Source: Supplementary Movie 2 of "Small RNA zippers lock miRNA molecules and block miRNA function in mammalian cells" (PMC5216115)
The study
The authors design LNA-modified oligonucleotides, called small RNA zippers, intended to pair with one half of one miRNA molecule and the other half of the next, and test them in human breast cancer cell lines.

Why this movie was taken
It is one of three wound-healing recordings (control oligo, miR-221 zipper, miR-221 Δzipper, the version without the one-nucleotide gap). This one shows MDA-MB-231 cells transfected with the zipper against miR-221, a miRNA previously linked to cell migration. A confluent monolayer was scratched with a 10 µl pipette tip, rinsed with PBS and kept in DMEM with 0.1% FBS. Single greyscale transmitted-light view, no fluorescent marker; the cell-free vertical band is the wound, with the monolayer on both sides. One frame every 15 min for 48 h (193 frames). The red bar at lower right appears to read 0–250 µm; the paper gives a wound width of about 300 µm, which does not fit well with that bar, so absolute scale is uncertain.

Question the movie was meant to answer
How do the cells at the wound edges behave, and how does the wound width change over 48 h, in cells given the miR-221 zipper?

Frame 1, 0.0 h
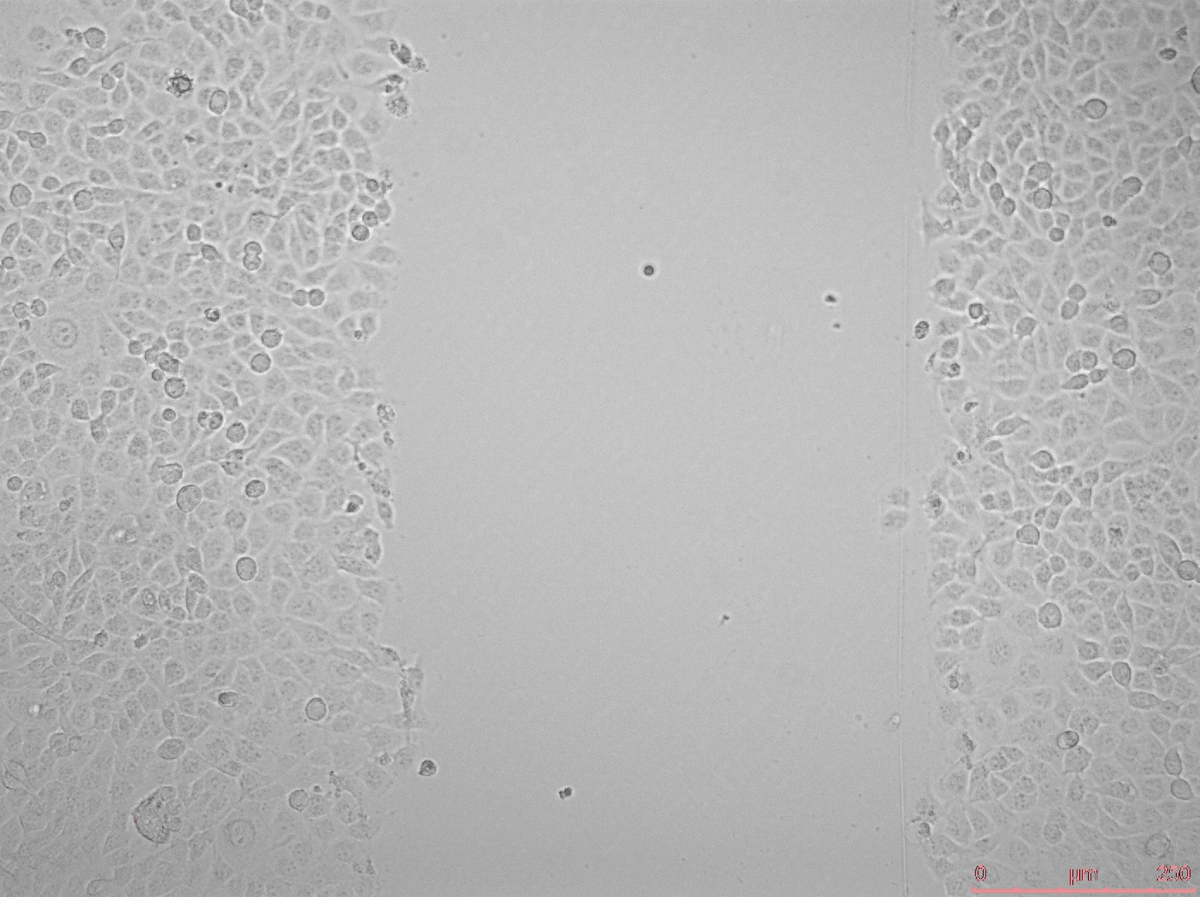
These are MDA-MB-231 cells, a mesenchymal-like breast cancer line that makes little E-cadherin. In other scratch assays they close a wound mostly as loosely coupled individuals: cells at the free edge lose contact on one side, extend actin-driven lamellipodia, grip the substrate through integrins and pull forward, while cells behind follow or divide. The zipper is designed to tie miR-221 molecules end to end so that they cannot silence their target mRNAs. If miR-221 supports motility here, edge cells should advance slowly, although only the control movies can show that. The 0.1% serum should restrain proliferation, so closure would mainly report migration.

At this moment the cells have just been wounded and have not visibly responded. Both sheets are densely packed with polygonal and spindle-shaped cells, and the cleared band, roughly 45% of the field's width, holds only a few stray rounded cells or fragments. The margins are abrupt, with crumpled, probably damaged cells along them and almost no broad protrusions into the gap. Round cells scattered through the sheets, some in touching pairs, are probably a mix of dividing and loosely attached or dying cells, so division has likely not stopped. A few unusually large cells with big nuclei may be polyploid.

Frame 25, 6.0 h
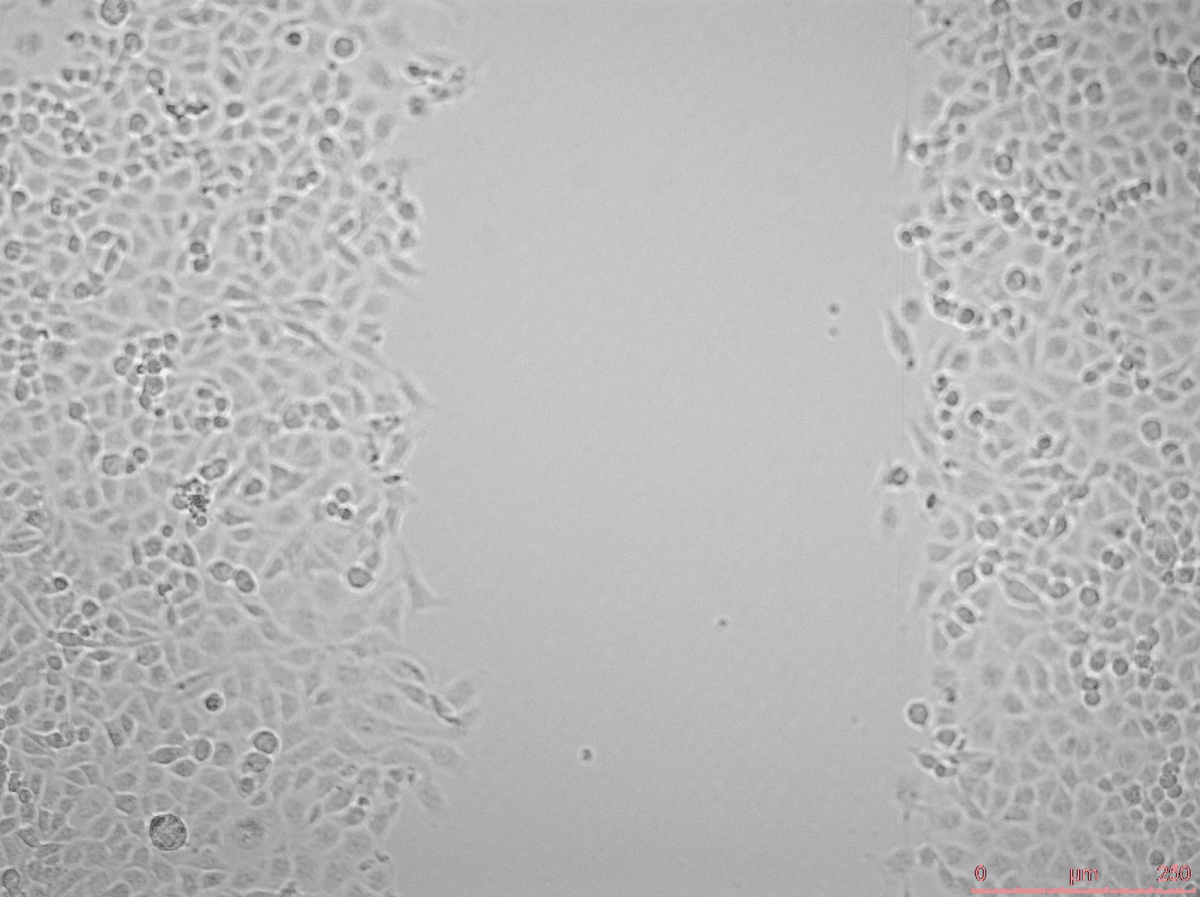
The edge cells have switched from a cut margin to active but uneven migration. Within about 2 h, spindle-shaped cells low on the left margin stretch into the gap as a loose fan, and by 6 h single cells there and on the right margin extend pointed or flat protrusions. This fits integrin-anchored, actin-driven crawling with weak cell–cell coupling. The average margins advance little, and the wound narrows by about a tenth. The control and Δzipper recordings lose the same fraction over these 6 h, so no effect of the zipper is visible yet; low serum and recovery from scratching, shared by all three, are enough to explain the slow start.

Behind the left edge, one very large flat cell rounds up by 2–3 h and cleaves by 5 h, so low serum has not stopped division, and even this probably polyploid cell can enter mitosis. Another large round cell breaks abruptly into a blebbed cluster by 4.8 h, probably apoptosis, perhaps after failed mitosis. Net closure therefore reflects migration plus some division, minus death.

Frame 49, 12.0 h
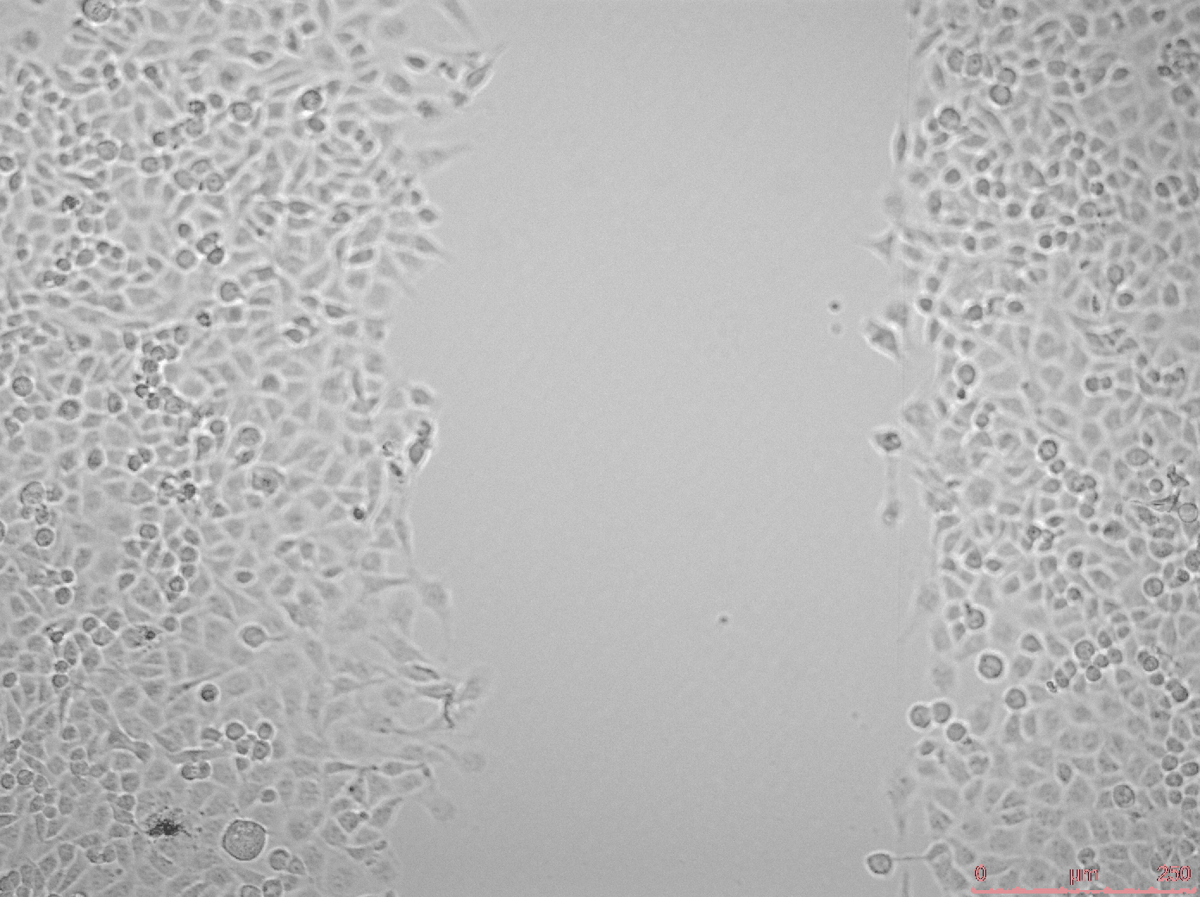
The edge cells are still migrating as separate units, and polarity is turning toward the gap faster than the sheets advance. Along the upper left margin, cells elongate into pointed tips facing the wound. On the right, a spindle cell that lay along the edge becomes broader and angular and points inward. Other stretches barely move, so the wound narrows by less than a further tenth. Some protrusion is lost again: low on the right margin, a cell stretches into the gap by 9–11 h, then rounds up by 12 h while still tethered to a neighbour by a thin strand. This is probably mitotic rounding or failed adhesion. Slow closure thus fits poorly sustained advance rather than absent protrusion, though whether the zipper causes it needs the control.

Turnover continues behind the left edge. A giant round cell breaks into dark fragments at 7–9 h, probably dying, while its giant neighbour rounds up by 11 h, possibly entering mitosis.

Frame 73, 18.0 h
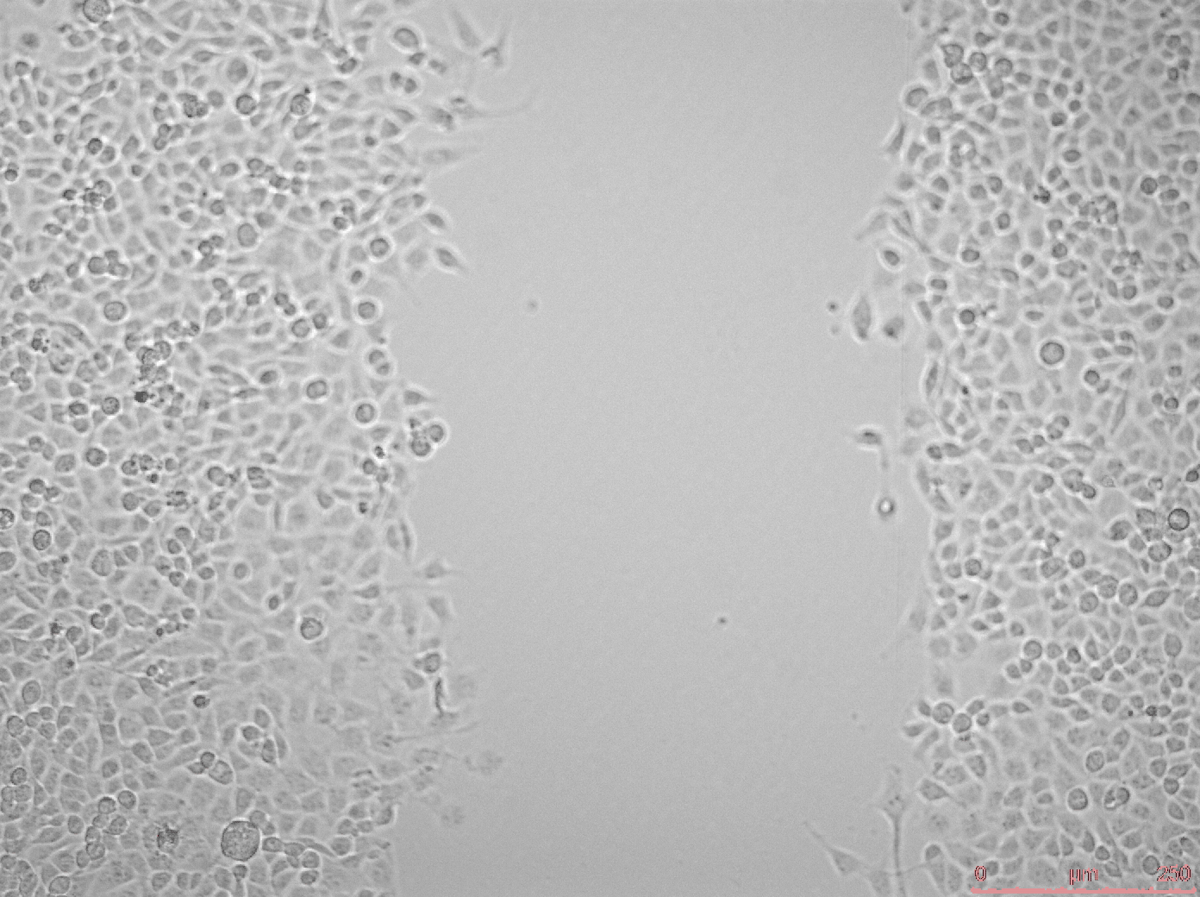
Edge cells keep reshaping and dividing, but little of this becomes lasting advance, so the wound narrows by only about 3%, against about 6% over the same hours in the control recording. Low on the right margin, the tethered round cell cleaves into two by 12.2 h, so its rounding was mitotic, and it kept its thin strand to the neighbouring cell throughout. One daughter sends a long process into the gap by 13.2–13.5 h, while the other spreads near the strand. A dividing edge cell can therefore recover its gap-facing polarity within about an hour.

Higher on this margin, the spread cell facing the gap draws in to a compact oval around 13.0–13.2 h and then re-elongates beside the paler neighbour it already had. It contracts and respreads without dividing, and the pair stays almost in place. Along the upper left margin, a cell grows a thin process from about 16 h while its body barely follows. Protrusion therefore works, and traction or rear release may be limiting, which is compatible with miR-221 inhibition but does not prove it.

The giant cell behind the left edge stays round without cleaving, making normal mitosis unlikely; prolonged arrest or detachment fits better.

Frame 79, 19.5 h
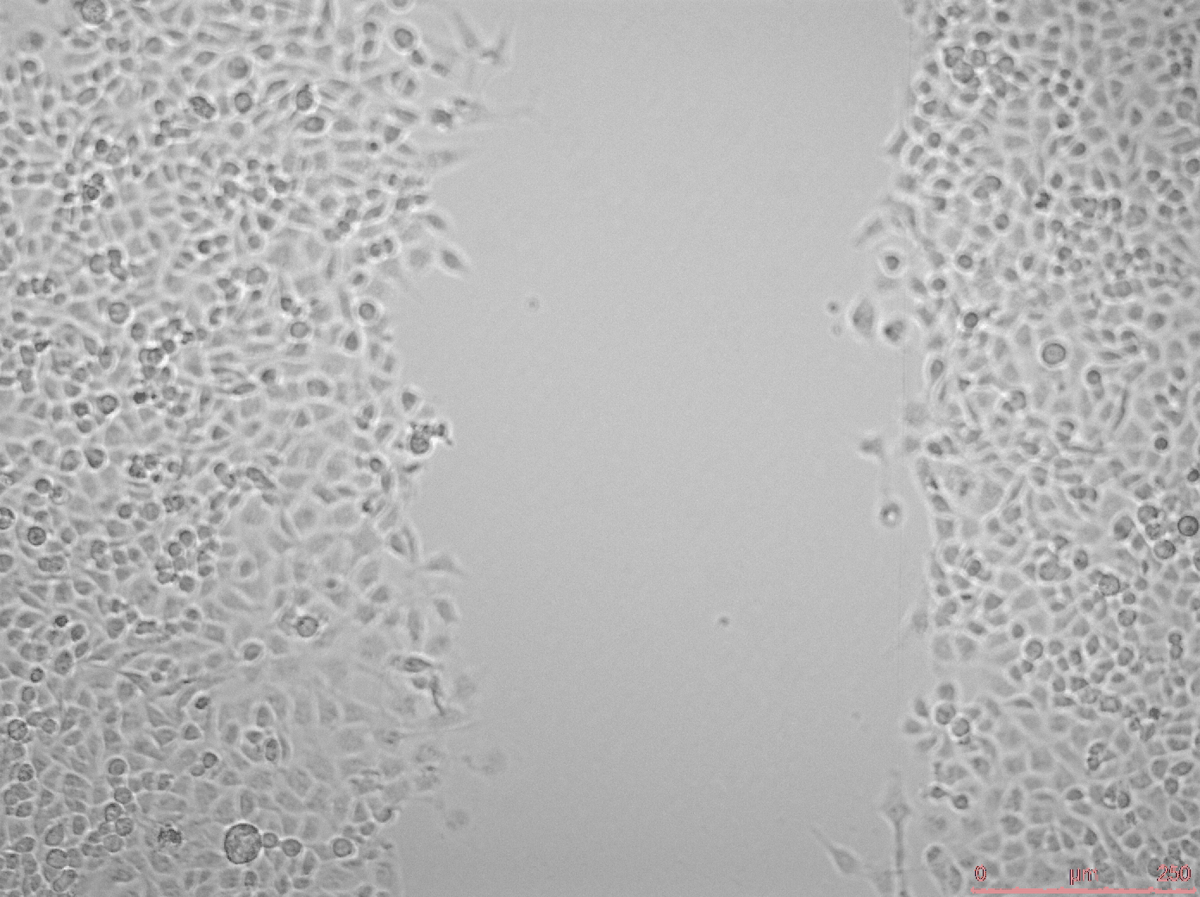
The edge cells are remodelling their shape and adhesion without gaining ground, and the wound width is essentially unchanged over these 1.5 h. On the right margin, the gap-facing cell and its paler neighbour stay in place while the gap-facing cell broadens from a spindle into a flatter fan, consistent with continued spreading on the substrate. Below it, the isolated cell in the gap draws its elongated body into a compact, angular shape while its thin strand persists. Actomyosin contraction has probably shortened it faster than a new front could form. The long process on the upper left margin also persists with almost no body advance, again placing the limit after protrusion.

At the middle of the left margin, one of two touching round cells breaks into small blebs by about 19.2 h, probably apoptosis, so the edge also loses a potential migrant. The giant cell behind remains round and uncleaved, further weakening normal mitosis. Slow closure still fits miR-221 inhibition, but low serum remains an alternative.

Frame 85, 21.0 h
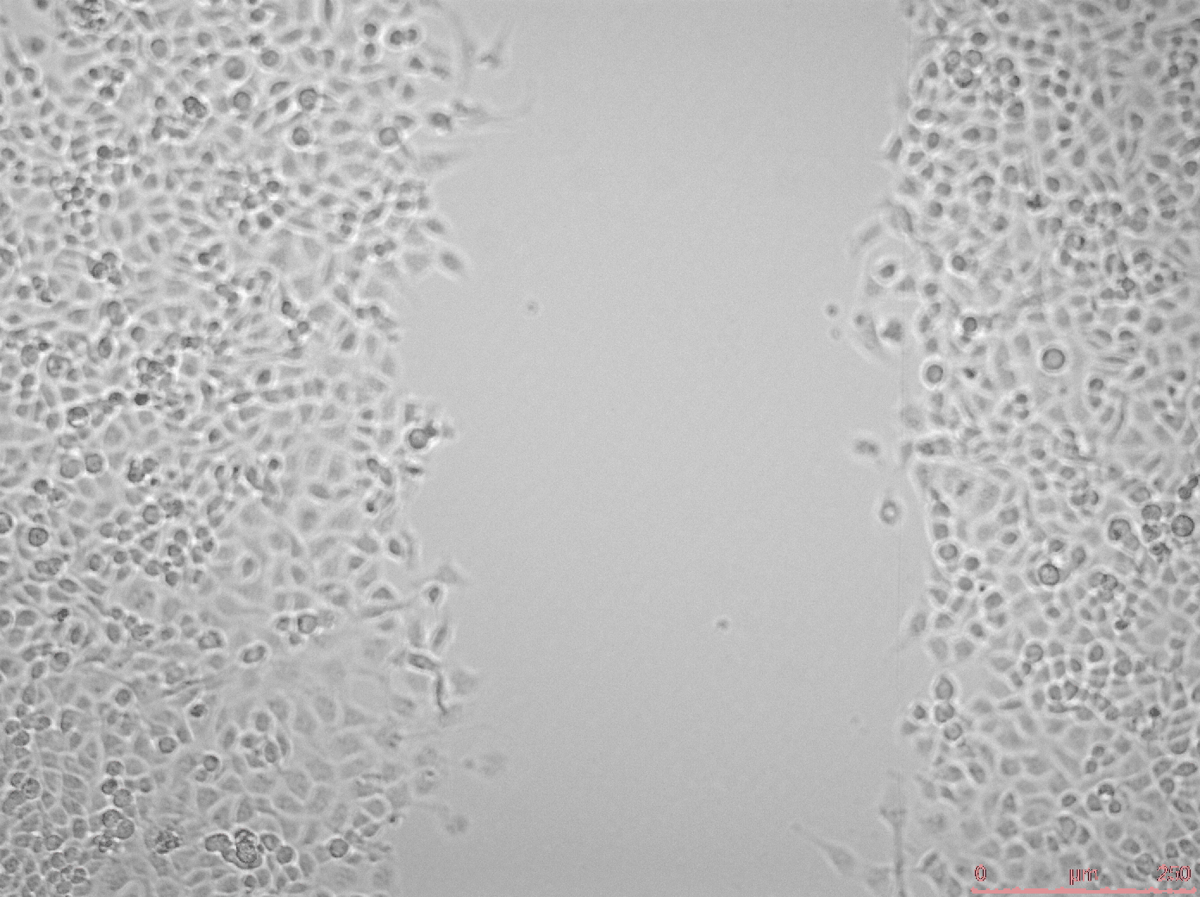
The edge cells still remodel without gaining ground, and the wound width is essentially unchanged. On the right margin, the gap-facing cell and the rounder cell just above it flatten into thin, broad lamellae, so their outlines nearly join. They are gripping and covering substrate locally, but their cell bodies barely move forward. The long process at the upper left margin also persists without its body following.

Just below the spreading pair, an elongated edge cell rounds up by about 20.0 h and stays round, probably entering mitosis, although no cleavage is visible yet. Rounding takes it out of migration for now.

Behind the left edge, the giant cell that had been round since about 11 h abruptly breaks into irregular lobes between 19.8 and 20.0 h. The lobes spread apart by about 20.5 h, then draw together again into a tight cluster by 21.0 h. After some 9 h without cleaving, this regathering fits an aborted, multipolar cleavage at least as well as apoptotic fragmentation, which would normally keep scattering. The movie cannot link this to the zipper, since such giant cells were present from the start.

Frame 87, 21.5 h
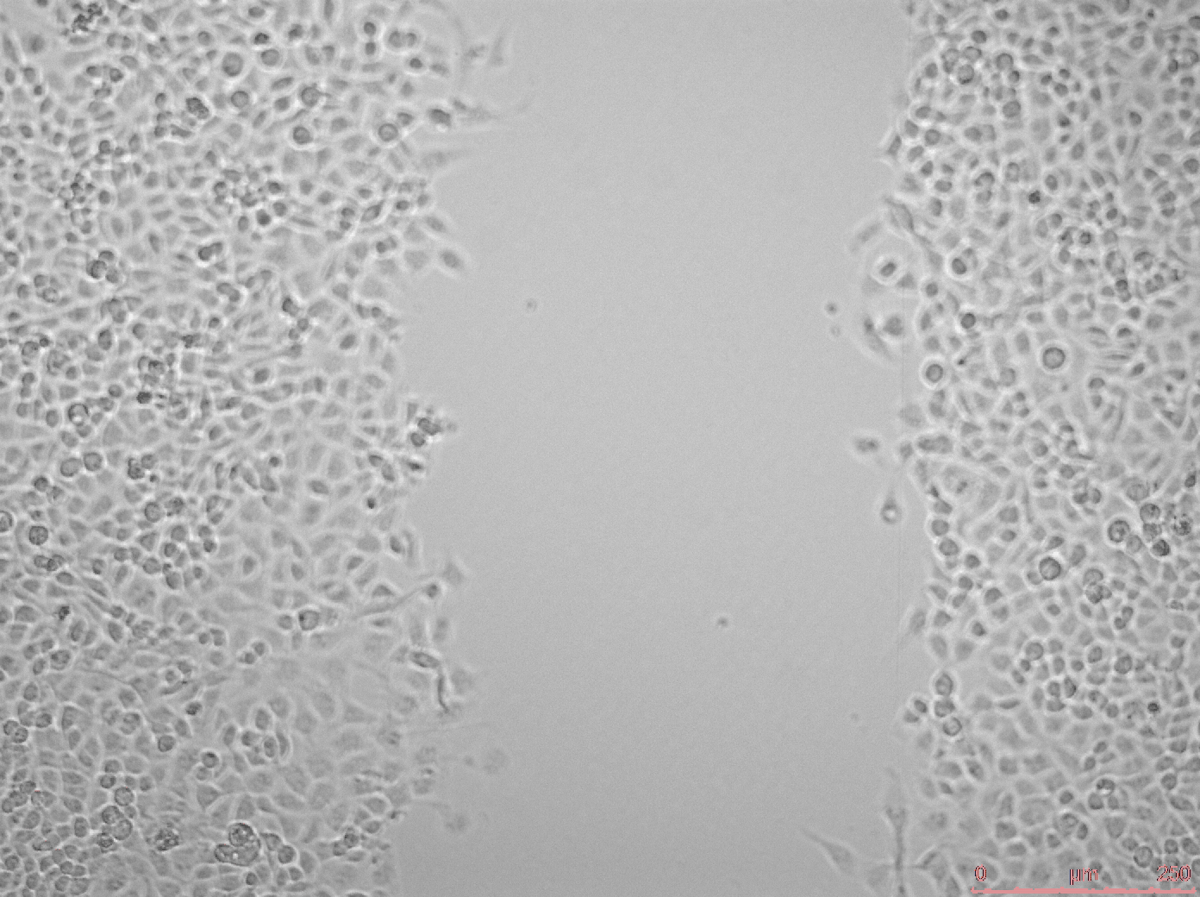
Division, not only loss, now marks the left edge, while the wound width is essentially unchanged. At the middle of the left margin, the surviving partner of the cell that fragmented around 19.2 h stays a smooth sphere to 21.0 h, pinches at 21.2 h and is two rounded bodies by 21.5 h. The constriction and the smooth outlines make this very probably cytokinesis, although remains of the dead neighbour still cling beside it. The edge site has therefore lost one potential migrant and probably replaced it.

Deep in the right sheet, a large round cell becomes coarse and speckled by 21.2–21.5 h, which fits death better than an orderly division. Low serum, transfection stress or the zipper could each contribute. Behind the lower left edge, the lobes of the giant cell go on drawing together, so it is not simply falling apart.

On the right margin, the cell that rounded by about 20.0 h is still round and uncleaved, so mitosis remains possible but unproven. Just outside that margin, a small round cell draws out a thin process toward the sheet and becomes teardrop-shaped; it is probably re-adhering, but it is not advancing into the wound. The neighbouring broad lamellae persist without carrying their cell bodies forward.

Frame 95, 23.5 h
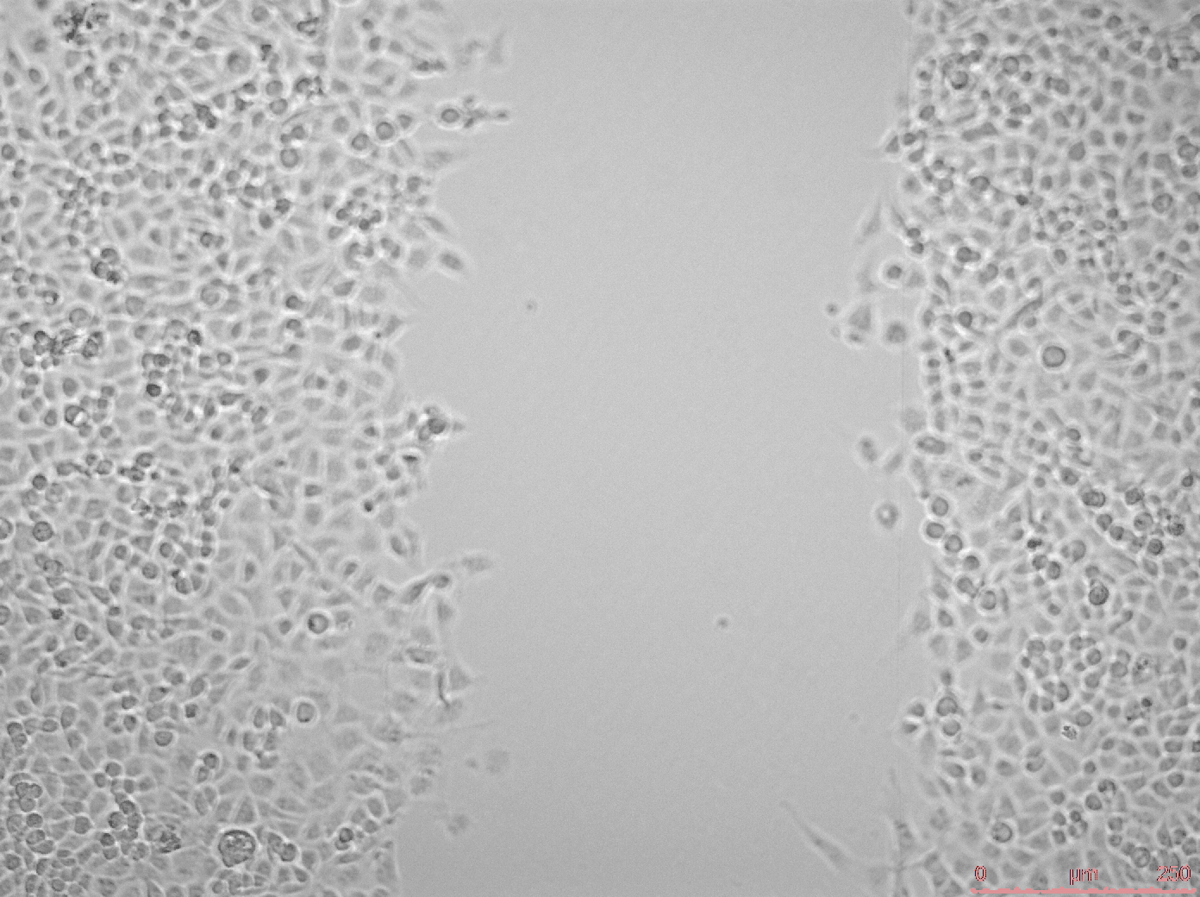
Division now supplies new cells at the right margin faster than migration carries them forward, and the wound width stays essentially unchanged. The cell that rounded by about 20.0 h has cleaved by 21.8 h, confirming mitosis, and its daughters stay in line along the edge. Higher on this margin, a spindle-shaped edge cell rounds up by 22.2 h and is replaced by two small cells by 23.2 h, very probably a second division. Low serum has therefore not removed proliferation from the edge.

Behind the lower left edge, the lobes of the giant cell merge back into one smooth-edged round body by about 22.2–22.5 h, coarse inside but intact. A failed cleavage whose lobes re-fused, leaving one probably still polyploid cell, now fits better than apoptosis.

The broad lamella of the gap-facing cell is lost between 22.8 and 23.2 h as the cell draws into a compact triangle, probably by actomyosin contraction, gaining less than a cell width. The teardrop cell also loses most of its process, so its re-adhesion was not sustained.

At the upper left, the persistent long process collapses into a short beaded stub by 23.5 h, while a compact cell at its foot has rounded by about 23.0 h, probably entering mitosis; whether both belong to one cell is unclear. Single cells on the lower left and lower right still lengthen into the gap, so protrusion continues without sheet advance.

